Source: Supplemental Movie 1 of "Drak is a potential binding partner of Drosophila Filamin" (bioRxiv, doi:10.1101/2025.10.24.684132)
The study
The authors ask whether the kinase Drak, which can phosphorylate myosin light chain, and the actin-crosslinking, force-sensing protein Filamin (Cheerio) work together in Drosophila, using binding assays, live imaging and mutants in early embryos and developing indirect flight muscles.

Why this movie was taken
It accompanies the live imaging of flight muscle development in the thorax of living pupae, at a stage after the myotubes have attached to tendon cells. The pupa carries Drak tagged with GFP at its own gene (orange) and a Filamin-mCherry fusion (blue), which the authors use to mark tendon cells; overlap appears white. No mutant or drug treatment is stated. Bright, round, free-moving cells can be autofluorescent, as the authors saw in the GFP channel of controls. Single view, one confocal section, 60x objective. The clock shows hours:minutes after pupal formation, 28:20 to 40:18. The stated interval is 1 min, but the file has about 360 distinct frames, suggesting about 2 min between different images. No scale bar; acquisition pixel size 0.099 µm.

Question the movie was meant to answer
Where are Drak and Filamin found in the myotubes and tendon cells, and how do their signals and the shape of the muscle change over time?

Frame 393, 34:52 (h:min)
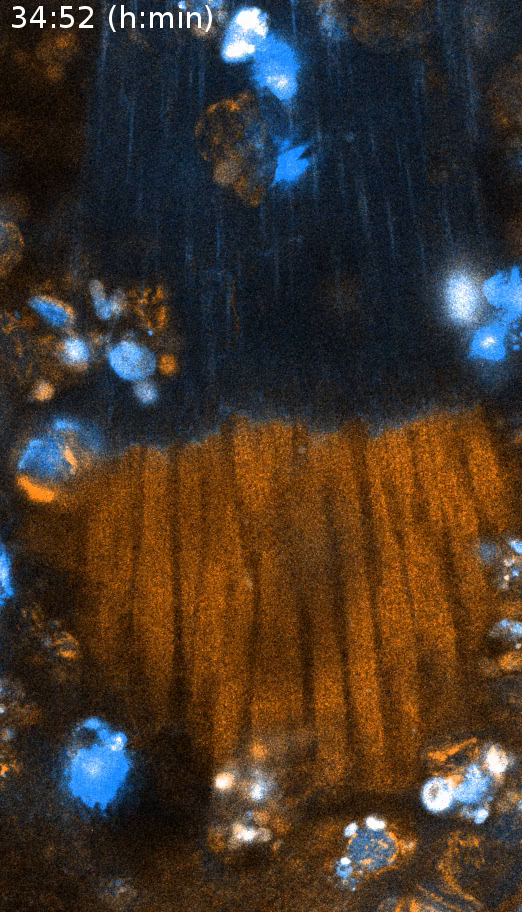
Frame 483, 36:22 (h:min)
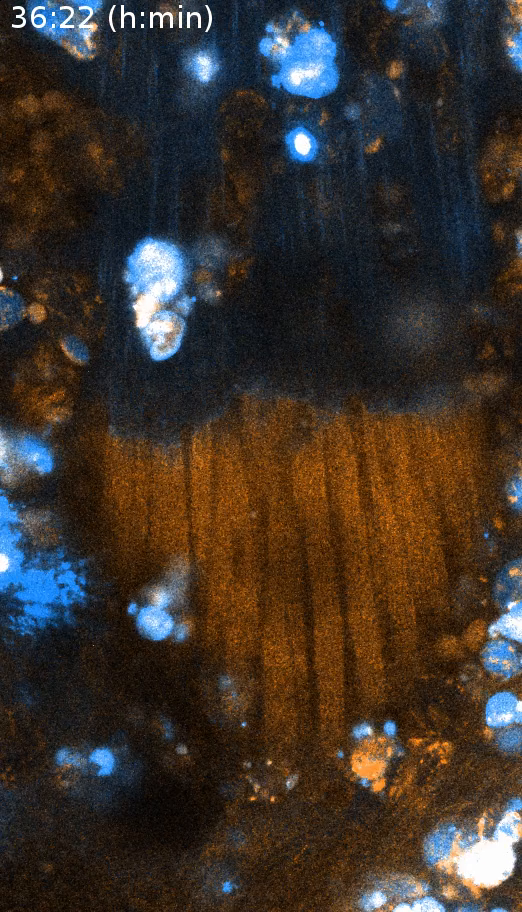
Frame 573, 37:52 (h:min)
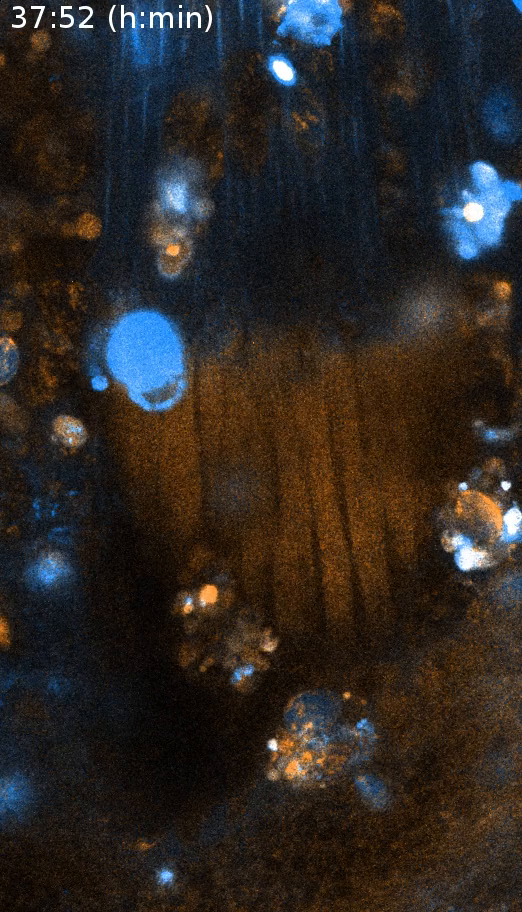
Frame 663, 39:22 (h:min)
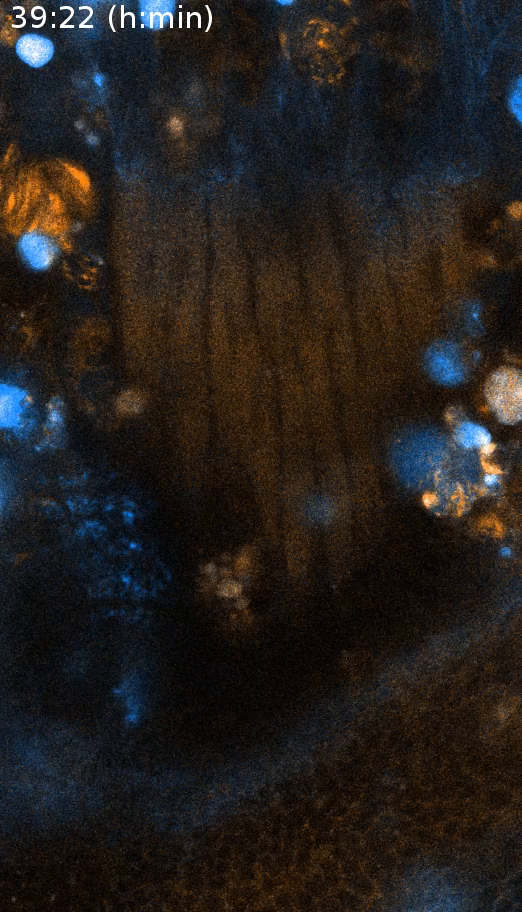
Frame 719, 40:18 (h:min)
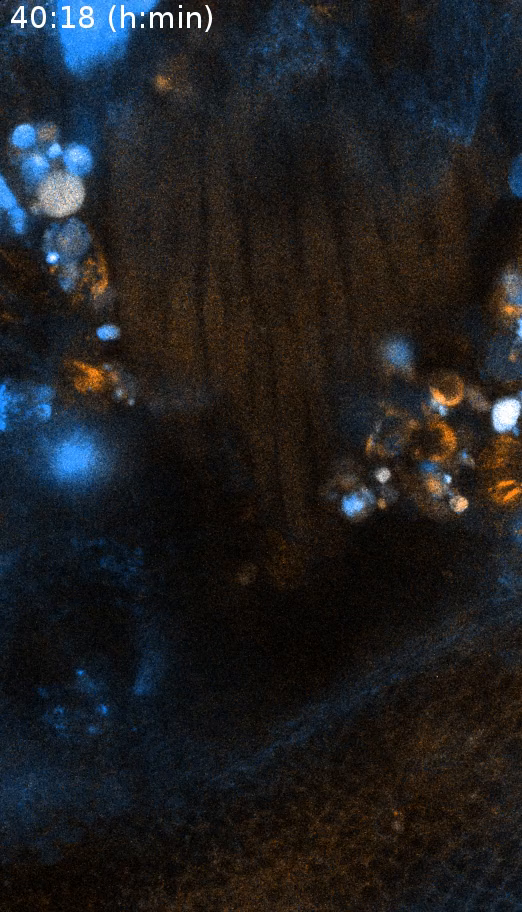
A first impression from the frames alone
Filamin-mCherry appears in the muscle along the Drak-GFP bands as the tips advance. Filamin-mCherry is confined to the tendon for most of the movie. From about 36:48, and clearly from 38:36, it shows inside the muscle with the same dark lanes as Drak-GFP and is strongest near the tips. Both proteins then share one territory for the first time at large scale, after compaction and as re-elongation may begin. A tip-to-belly gradient could mean Filamin is added first where force enters the muscle, or could come from interdigitating tendon folds. GFP dimming and a depth change contribute to the ratio.

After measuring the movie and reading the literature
Filamin enters flight muscle after compaction, densest near tip
In one filmed fly pupa, the actin-crosslinking protein Filamin, first seen almost only in the tendon, appears inside the flight muscle after it has fully shortened and becomes densest just behind the muscle's end; the paper already reports the arrival, and its own figure shows the end enrichment without comment.

Three tests this finding needs cannot be run here: a z-stack, muscle-only tagging or knockdown of Filamin, and a second movie. One that could be run, whether Filamin appears first at the tip, came out against it.

A flight muscle growing in the pupa first pulls itself short against its tendon and then lengthens again as its fibrils become sarcomeres. In this single movie of one muscle end, Filamin marks the tendon and Drak the muscle, and for hours a sharp line divides them.

Filamin does appear in the muscle. Because the file is a colour overlay, some orange leaks into blue, and the faint blue lanes before about 34 h are mostly leak. The link between blue and the muscle's lanes then rises roughly tenfold near the tip and fivefold in the belly by 38:56, and it vanishes when the lanes are shifted sideways. At equal Drak brightness it is weak early and strong late. The absolute blue lane strength rises too, so fading Drak is not the cause.

The end enrichment is there but moderate. After 38:10, 11 to 13 of 14 strips across the muscle are bluer near the tip than in the belly, against 2 of 14 and 3 of 13 before. Drak is also somewhat brighter at the tip, and only 6 to 9 of 14 strips exceed that by half. Tendon overlap probably accounts for the first 10-20 pixels; a broad overlap should remove more orange than is missing. A change of depth could contribute.

The timing speaks against tip-first entry. The belly leaves its baseline at 34:16, while the tip does not clearly do so; the tip pulls ahead only from about 36:30, as it starts to move back. That fits published work in which fibrils assemble along the whole fibre at once. Force as the cause is untested.

The paper states that Filamin appears in myotubes in a pattern just after maximal compaction (in print). Its Fig. 6C shows puncta at 35-37 h, densest below the junction at 37 h, against a dark background. The arrival is therefore reported, and the enrichment is pictured without a remark that I found. The first reader's claim of a first shared territory needs narrowing: both proteins already overlap in the tendon at 23 h.

The nearest paper outside this work places filamin in a layer about a micrometre thick at older muscle ends and weakly at Z-lines. What is left as new is a time course and a broad fading zone in one pupa, a modest extension.

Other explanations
(a) Bleed-through or display leak. Explains most blue lanes before about 34 h. Against as the cause later: leak-corrected lane amplitude rises while GFP falls; Fig. S4B shows a black 561 nm channel in a Drak-GFP-only sample, though at 23-24 h and other settings. Likelihood 0.03.
(b) Dimming GFP alone. Against: matched-brightness control and rising absolute lane amplitude. Likelihood 0.03.
(c) Tendon overlapping the tip, or interdigitating folds. For: haze near the tip without lanes at 34:30-36:30; GFP itself is slightly lower right at the tip (54 at 15-40 px against 60 at 40-80 px). Against: simple replacement of muscle by tendon would need a much larger GFP loss, since mCherry 20-60 px behind the tip is 61-27% of the junction excess with no GFP deficit (that test used a belly reference, where GFP is lower, so it is lenient); lane-locking; puncta in Fig. 6C. Likelihood as main cause of the gradient 0.2; it probably dominates the first 10-20 px.
(d) Depth change exposing another muscle layer. No z-stack; GFP shares a 1.3x gradient. Likelihood it contributes 0.35, sole cause of the arrival 0.1.
(e) Rising autofluorescence. Fig. 6C background panel at 37 h is dark. Likelihood 0.03.

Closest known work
Nearest: PMC13225219 (Biol Open version of this paper; passages read): same arrival of Filamin in myotubes after compaction. Left as new: only the time course and the tip-to-belly gradient, which its Fig. 6C pictures (seen in the preprint version).
PMC6092120 (Green 2018; passages read): filamin in an actin-rich layer within about 1 µm of flight muscle ends, affected by 48 h, and low filamin at all Z-lines; differs in being a thin layer in older muscle, not a broad fading zone at 36-40 h.
PMC6005683 (Spletter 2018; passages read): immature myofibrils assemble simultaneously along the fibre, short sarcomeres added later; fits the joint tip-and-belly onset, says nothing on Filamin in the passages read.
PMC3591300 (Katzemich 2013; passages read): Zasp52 and alpha-actinin puncta along flight muscle myofibrils at 30 h; different proteins, no end-to-belly gradient in those passages.
PMC5521747 (González-Morales 2017; one passage read): Cheerio at adult Z-discs; no developmental timing found.
PMC11221683 (opened): search terms matched only its references.

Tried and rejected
Tip-first addition: rejected as the better reading, since the belly leaves baseline at 34:16 and the tip does not clearly. A strong gradient relative to GFP: only 6-9 of 14 strips pass. Unmixing with an assumed palette over-subtracts (about -5 in bright muscle), so leak was recalibrated to 0.045; the mid-zone baseline itself wanders between 0.029 and 0.095, so mid-zone onset was not used. Near-tip baseline also wanders (0.035-0.067). Strip values at 36:00-37:40 are disturbed by blood cells (differences down to -70 and up to +51). In a check the column called meanB is the green display channel and is unused. Automatic tip tracking fails before about 30:30 and after about 39:20; checks use a hand-set tip line. Tendon lane slopes are unstable (-0.05 to 0.91) and unused; they mean lane-locking alone is not proof of muscle origin. Puncta spacing was not measured (noise, uncertain scale).

